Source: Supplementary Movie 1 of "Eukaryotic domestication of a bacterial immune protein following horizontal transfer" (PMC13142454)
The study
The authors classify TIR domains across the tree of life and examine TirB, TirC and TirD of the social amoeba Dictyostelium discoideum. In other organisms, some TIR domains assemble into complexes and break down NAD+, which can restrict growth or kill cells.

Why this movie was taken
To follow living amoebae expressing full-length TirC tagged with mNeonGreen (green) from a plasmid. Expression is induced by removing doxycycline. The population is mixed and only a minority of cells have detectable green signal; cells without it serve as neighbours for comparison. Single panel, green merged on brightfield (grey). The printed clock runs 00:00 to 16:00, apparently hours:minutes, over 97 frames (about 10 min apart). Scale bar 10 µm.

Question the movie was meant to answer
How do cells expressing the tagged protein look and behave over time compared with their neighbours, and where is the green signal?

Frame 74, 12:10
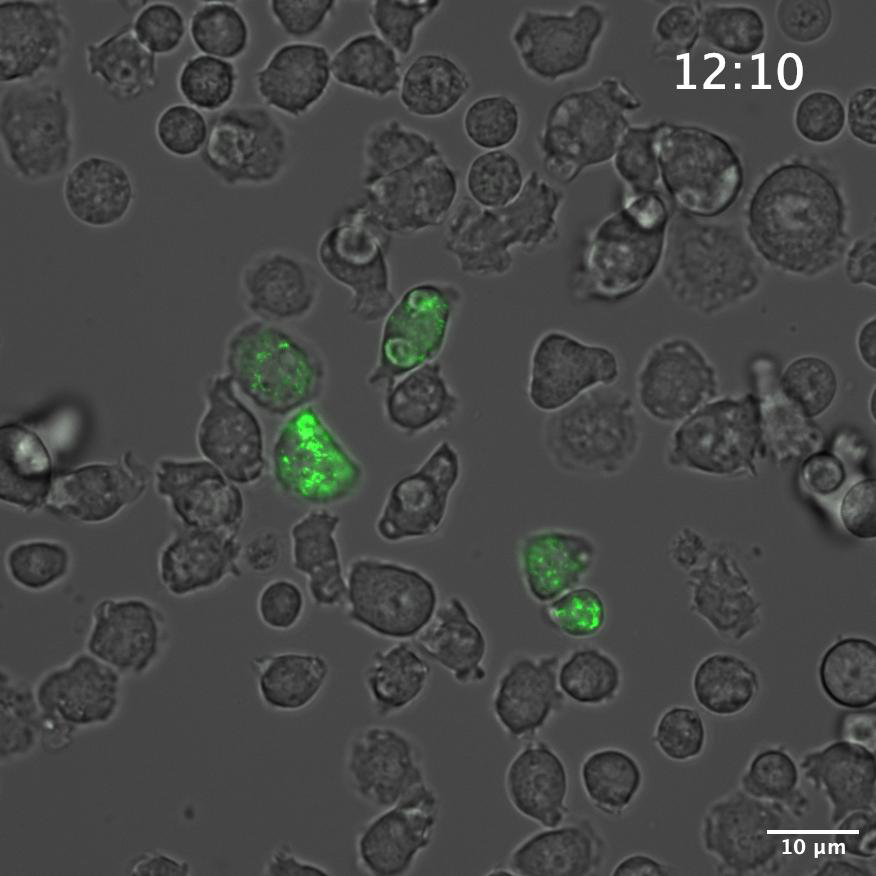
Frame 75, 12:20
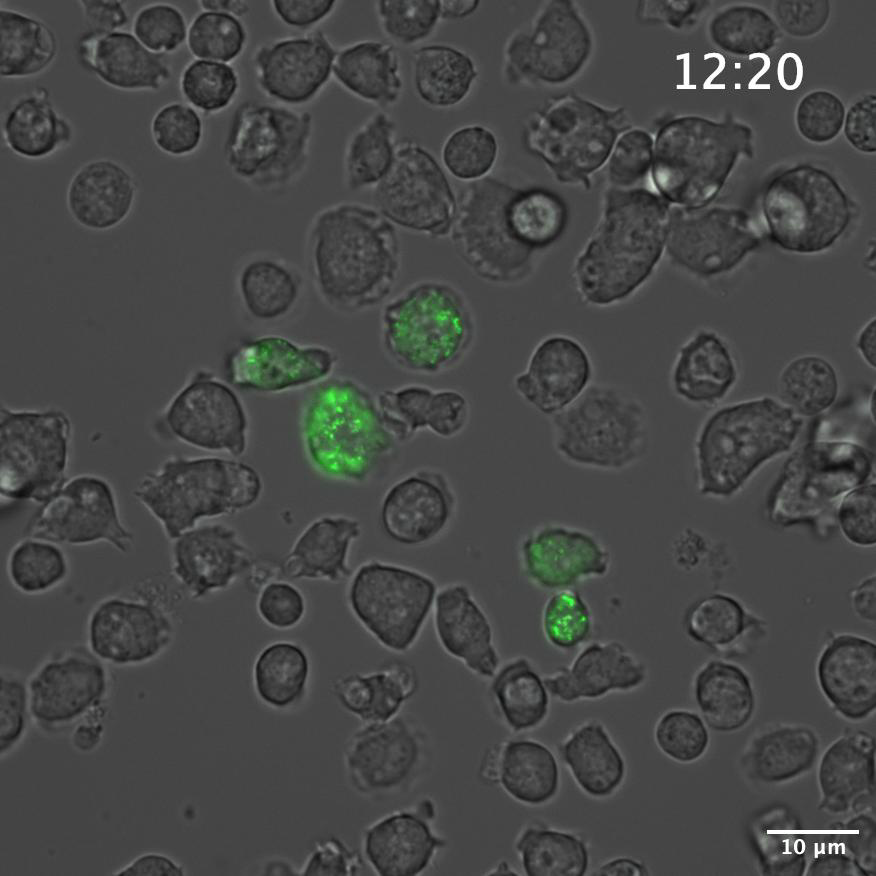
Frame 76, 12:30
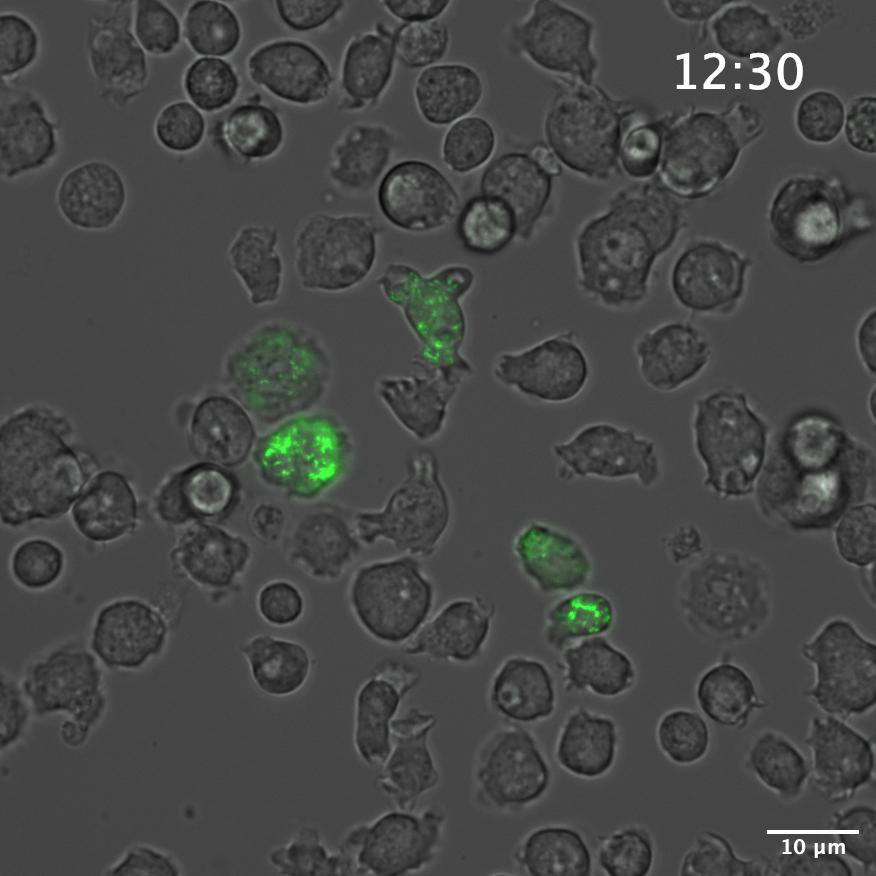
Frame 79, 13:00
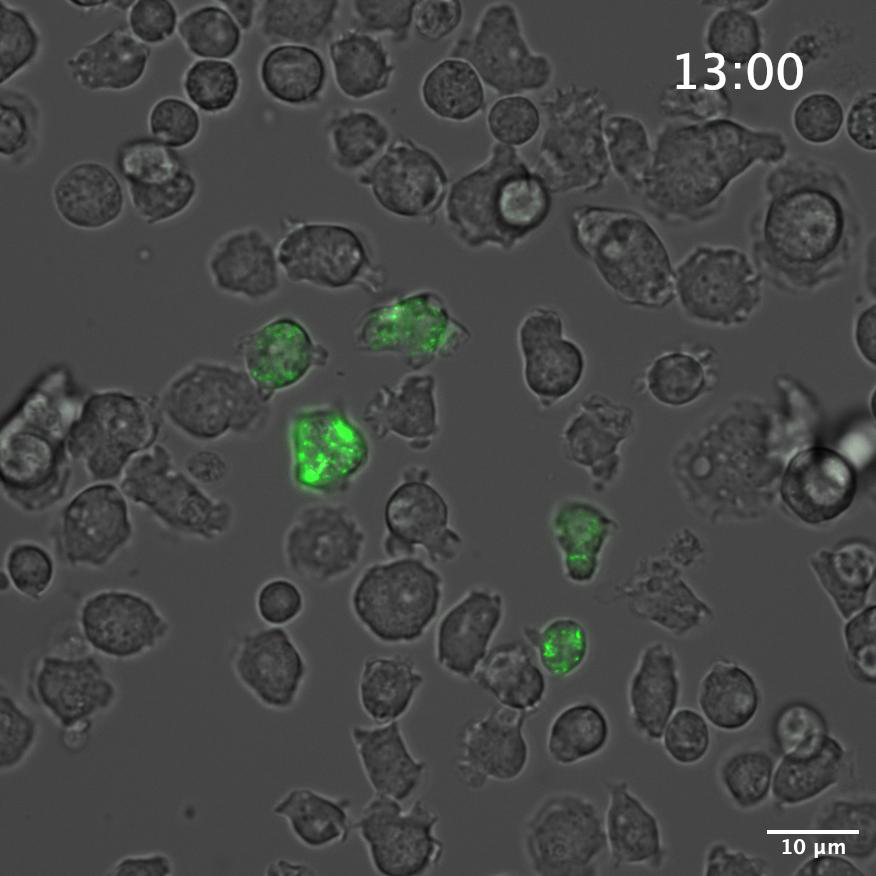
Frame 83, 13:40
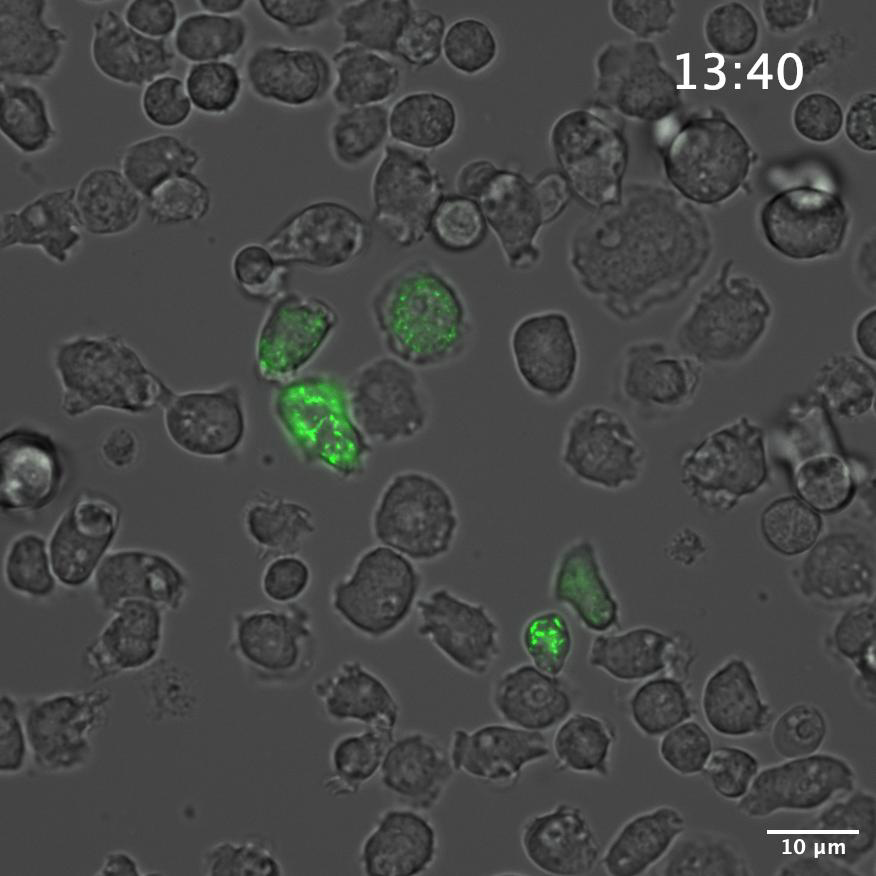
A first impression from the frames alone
Sisters with equal TirC at birth diverge hours later: one loses signal, turns diffuse and migrates; the other stays punctate, compact and mostly local. Seen: the sisters start with about 53% and 47% of the signal, both punctate. From about 12:00 the upper one becomes mostly diffuse, falls to about a third of its 11:50 total and makes long runs from 15:00 to 16:00. The other keeps its total and its clusters and shifts little. Similar imaging exposure argues against bleaching as the cause. Inference: a switch in TirC synthesis, turnover or plasmid retention may be coupled to motility, either as cause or effect. The punctate sister's roughly 9 µm step at 14:10-14:20 argues against a strict block. This is one pair only.

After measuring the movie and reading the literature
One sister amoeba loses its TirC signal
In the one pair of sister amoebae that could be followed, both held similar amounts of a tagged immune protein for over four hours, then one lost about two thirds of it and its bright clumps and later crawled off, while the other kept its clumps and mostly stayed put.

This rests on one pair, the only completed green division found. The tests that would name a cause (synthesis, turnover, plasmid content, control constructs) cannot be run on these files, and the one test of a motility link came out against it.

The lower green amoeba divides at 07:10. Its daughters share tagged TirC about 54:46 and both carry puncta. They differ in size: the lower one has the smaller green footprint from the start, so its compactness precedes the divergence. Both hold their signal for over four hours. Then, at about 11:43, the upper sister begins to lose it with a half-life near 2.2 h. A plateau followed by decay fits much better than decline from birth. Bright spots and median signal fall together, and about a third of the total remains. The lower sister's clumps brighten, though its total also drifts down by about 3% per hour.

Bleaching does not explain it: three of three other green cells under the same exposure end higher than they began. Nor does display clipping: with even a large assumed black level, about half is still lost. The change is plain by eye.

The upper sister then moves faster, but about two and a half hours later. Its median step rises to 5.6, then 11.5 um per 10 min, against about 1 um for its sister. Speed and signal share a time trend; once that is removed the correlation is zero, on few steps. A dim resident is as slow as the brightest. A link between TirC and motility is not shown. Comparison with unlabelled neighbours failed.

My inference, about 60%, is that one sister largely stopped making a plasmid-borne protein in mid-cycle and turnover did the rest. The plasmid is extrachromosomal and few cells are green; such plasmids express unevenly in Dictyostelium (PMC5976153). Simple loss of the plasmid at division fits poorly if TirC mRNA lives about 40 minutes, as another gene's does. Switched-on clearance would look the same and is untested.

The paper describes puncta, motility and division, and calls these cells indistinguishable from neighbours; it does not mention this divergence in what I read. The second movie offers no usable pair. What is new is the time course in one cell; the likely cause is ordinary.

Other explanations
1. Switched-on clearance of TirC in D (autophagy or proteasome), about 20%. For: abrupt onset after a plateau. Against: nothing decisive; diffuse signal falls as well as puncta. Untested.
2. Plasmid left out of D at the 07:10 division, about 10%. Against: with a 40 min mRNA lifetime (act5-MS2, PMC4850746) this model fits much worse (AIC 235.6 v 157.1), even with the mRNA start pushed to its limit of 20 times steady state. It assumes constant turnover and that TirC mRNA resembles act5. Gradual copy dilution remains possible.
3. Focus, bleaching, clipping or segmentation, under 5%.
4. TirC assemblies hold a cell in place and their loss releases it, about 8% (may coexist with 1 or the main account). For: order of events in D. Against: lag of about 2.5 h, no detrended correlation, P's 9 um step with clumps intact, and the paper calls full-length TirC cells motile.
5. TirC harms P and makes it compact, about 10%. For: brighter clumps in a small round cell. Against: smaller from birth, still extends and moves, no lysis by 16:00.

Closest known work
Nearest opened: PMC5976153. Same: extrachromosomal plasmids in Dictyostelium express far more variably than a knock-in. Differs: population snapshots of GFP. Left as new: the time course of one sister losing a punctate fusion protein within a cell cycle.
PMC4850746 (opened): actin transcription in Dictyostelium fluctuates with extended inactivity; mRNA lifetime about 40 min. Differs: endogenous gene, minutes to tens of minutes, no protein loss.
PMC6418128 (abstract only): mouse stem-cell sisters, correlated transcription that drifts apart. Differs: organism, reporter.
PMC13604051 (abstract only): drug-driven 80Q aggregate reduction in Dictyostelium. Differs: drug, protein.
PMC13142454: source, opened.

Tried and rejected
Two tracking scripts failed, replaced by seeded watershed with hand-placed positions from frame 79; sister labels were exchanged before frame 77 and corrected in a check. Tracking of unlabelled neighbours failed (2-4 complete tracks per window, implausible paths), so no comparison with dark-cell motility is claimed. Transfer from D to P rejected: P does not gain what D loses. A second division of D was not seen. Frame 94, where D touches a resident, is left out of the decay fits. Two large whole-field registration values (frames 59, 95) were not followed up; the median is 1.4 px. Other divisions: sampled earlier frames show four green cells and no completed division; the brightest cell pinched and re-fused, and the middle one showed a waist at frame 39 but was single next frame.

